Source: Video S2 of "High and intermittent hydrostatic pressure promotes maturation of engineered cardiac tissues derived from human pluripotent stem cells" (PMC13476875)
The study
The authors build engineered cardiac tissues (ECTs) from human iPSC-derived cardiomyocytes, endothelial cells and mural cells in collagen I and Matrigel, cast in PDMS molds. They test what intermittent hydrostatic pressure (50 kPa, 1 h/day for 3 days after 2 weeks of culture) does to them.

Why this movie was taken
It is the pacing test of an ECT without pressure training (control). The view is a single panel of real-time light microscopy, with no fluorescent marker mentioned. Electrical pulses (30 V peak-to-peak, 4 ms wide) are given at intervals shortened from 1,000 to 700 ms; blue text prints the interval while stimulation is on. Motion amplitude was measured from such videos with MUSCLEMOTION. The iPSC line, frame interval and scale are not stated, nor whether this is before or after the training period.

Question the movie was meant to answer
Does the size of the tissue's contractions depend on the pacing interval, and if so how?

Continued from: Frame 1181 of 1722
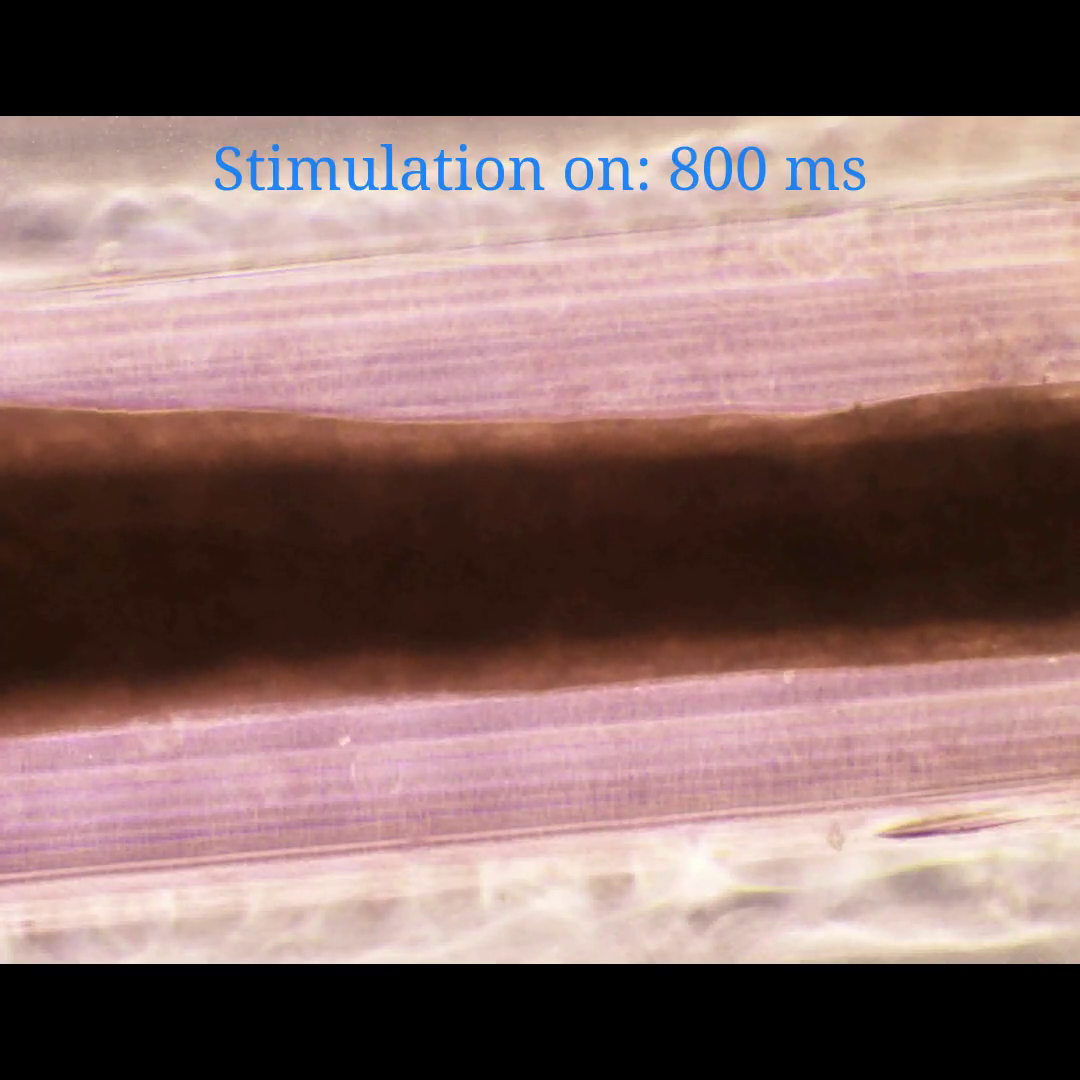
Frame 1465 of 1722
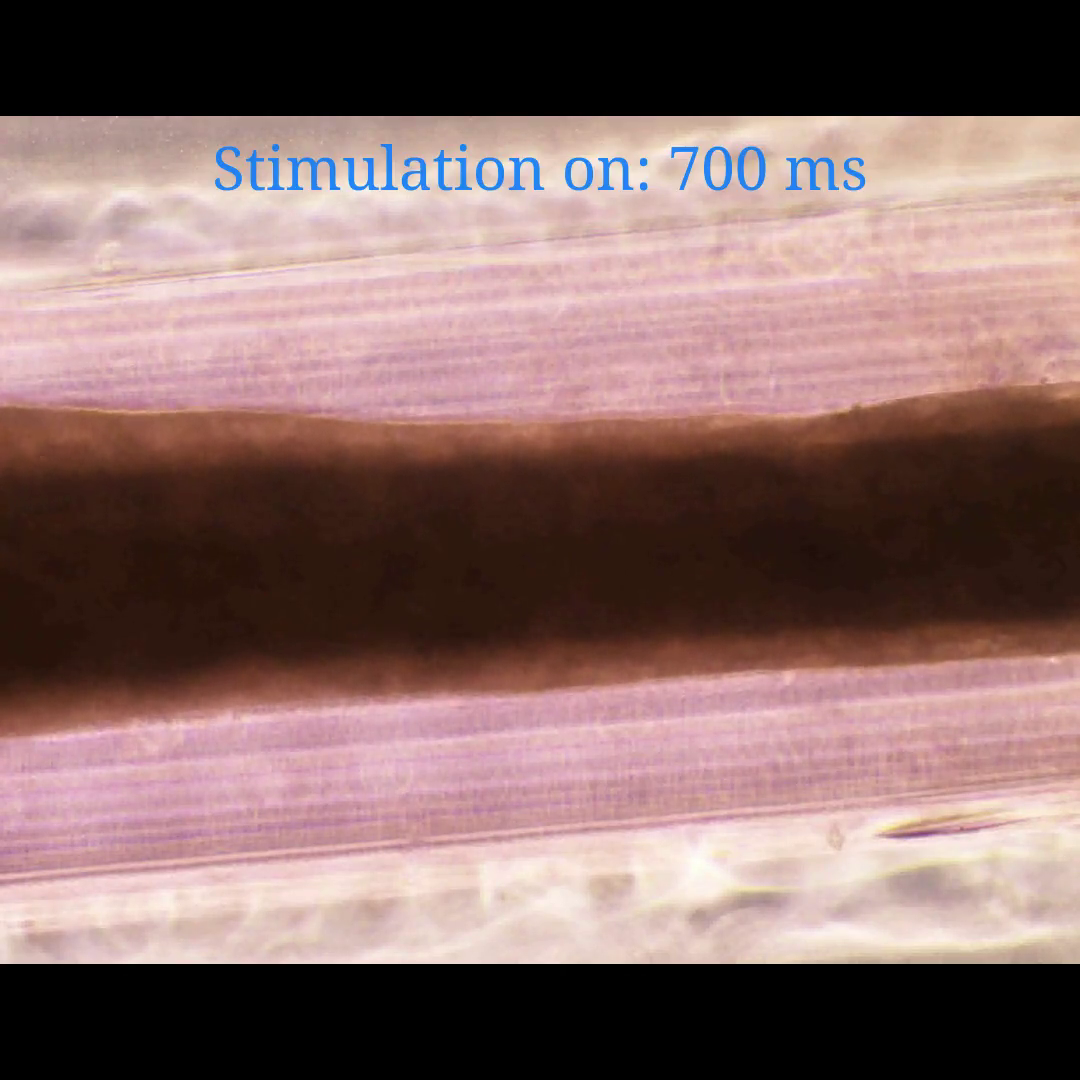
The tissue ends the 800 ms train, beats irregularly on its own, and is then taken over by 700 ms pacing. Four more beats come 24 frames apart up to about frame 1258. After 50 quiet frames an unpaced beat comes near 1308, and another 77 frames later near 1385.

The next two beats, near 1427 and 1449, are about 21 frames apart, as 700 ms predicts. The first falls while "Stimulation off" is still printed, but its spacing suggests that it was already triggered, as the labels have lagged at earlier trains. The margins start moving again at 1447 after almost no rest, hold near their displaced position from 1450 to 1456, and are nearly back by 1465. The cardiomyocytes had therefore recovered excitability within about 700 ms.

The last beat is the smallest of these three at five of six sites along the margin. At three of those sites the excursion falls in steps as the preceding gap shortens from 77 to 42 to 21 frames. The large beat at 1385 shows that the tissue had not simply run down: given a longer rest, it could still contract about as strongly as its early beats along most of the strip. Each contraction thus seems to depend on recovery time, probably of calcium release or calcium entry. One early beat cannot show what sustained 700 ms pacing does.

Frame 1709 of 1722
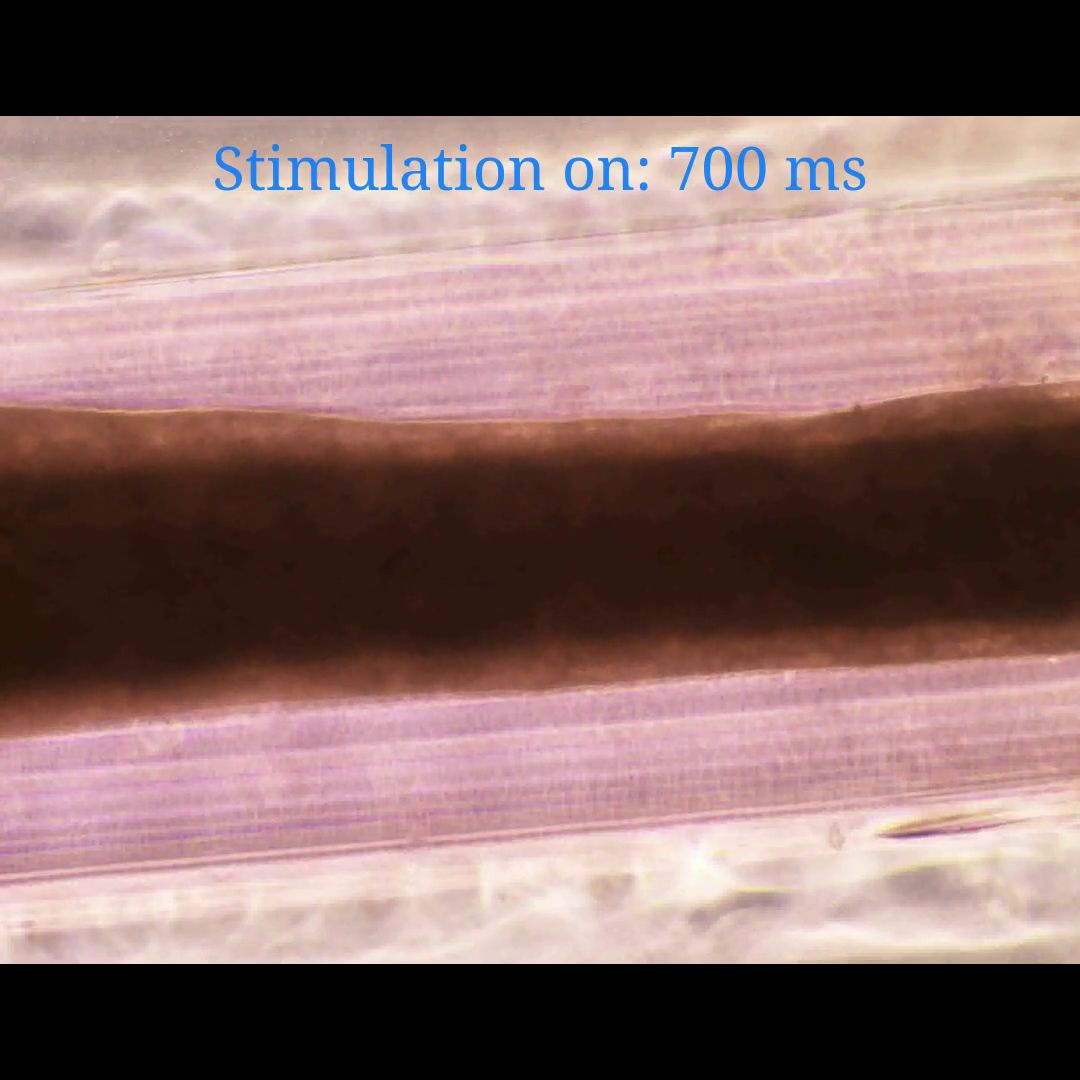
The tissue follows 700 ms pacing beat for beat, with smaller and shorter contractions, and then stops. Ten more beats come about 21 frames apart, the last beginning near frame 1659. Beat spacing has now shrunk in proportion to all four intervals, which implies about 30 frames per second and makes one-to-one capture secure.

Margin excursion in this train is 10 to 27% below that at 1,000 ms across six sites. Two things contribute. The margins reach less far from their quiet position, by about 8 to 11% along the middle and one end of the strip. They also relax slightly less fully, leaving on average about 8% of the excursion between beats compared with about 4% at 1,000 ms. Each contraction lasts about 10.5 frames at half height instead of 12.5. This fits less calcium delivered per beat, with calcium removal or elastic recoil just short of finishing; neither calcium nor force is measured.

The train shows no alternation and no progressive decline, so the cells reach a new steady level rather than failing step by step.

The tissue is quiet from about 1675 while 700 ms is still printed. Pulses probably ended before the label, as after the 900 ms train; abrupt loss of capture is possible but less likely, since the last beat is about as large as those before it. The outline and attachments look unchanged.

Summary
This engineered human cardiac cable beats spontaneously but follows faster electrical pacing, and its contractions shrink as the interval shortens. Pulses probably depolarize coupled cardiomyocytes, whose calcium rise drives myosin; calcium removal and elastic recoil then restore the strip. After an unpaced beat near frame 25, the tissue beats in four regular trains, at roughly frames 89–400, 564–820, 1018–1270 and 1427–1675. Beat spacing falls from about 30 to 27, 24 and 21 frames, in proportion to 1,000, 900, 800 and 700 ms, which implies about 30 frames per second and one-to-one capture. Each train begins before its label appears, so the labels lag the pulses. Sparser, irregular beats occur between trains. The shorter intervals come largely out of rest, although contractions also shorten at 700 ms, from about 12.5 to 10.5 frames at half height.

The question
Yes, in this tissue. Margin excursion falls at each faster step at five of six sites, and from 1,000 to 700 ms it drops by 10 to 27% at all six. Whole-strip image difference, the principle behind MUSCLEMOTION [PMC5805275], falls by about 4, 13 and 19% at 900, 800 and 700 ms. The margins reach less far and also relax slightly less fully. No train shows decline or alternation. The same measure at one site rises by about 4% from 1,000 to 700 ms in the companion movie, probably the pressure-trained tissue, so the method can show either direction. This is a negative rate response, as reported for engineered tissue held at fixed stretch [PMC8120210], and opposite to non-failing adult myocardium [PMC6198135]. Reduced calcium release or entry per beat is a likely cause but is not imaged. Intervals were only ever shortened, so order is confounded with rate; a full-sized unpaced beat near 1385 argues against simple run-down. This is one tissue, and motion is only a proxy for force.

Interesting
1. The tissue is quiet from about 1675 to the end, although 700 ms is still printed at 1709. Pulses probably ended before the label, as after the 900 ms train, because the last beats do not fade. Abrupt loss of capture is less likely; recording pulses alongside voltage would decide.

2. A beat near 1018 starts only 19 frames after the previous one, before relaxation is complete, and adds about a quarter less excursion. Beats after longer gaps tend to be larger. This suggests that contraction size follows recovery time, through calcium stores or calcium channels. Single test pulses at graded delays, with calcium imaging and SERCA or ryanodine-receptor block, would test it.

3. The tissue pauses for about 50–80 frames after each of the first three trains, and unpaced gaps range from about 44 to 77 frames. Overdrive suppression could contribute, but the pause does not grow with rate, and irregular or competing pacemaker sites could explain both. Confidence is low. Repeated trains of equal length and voltage mapping would separate these.

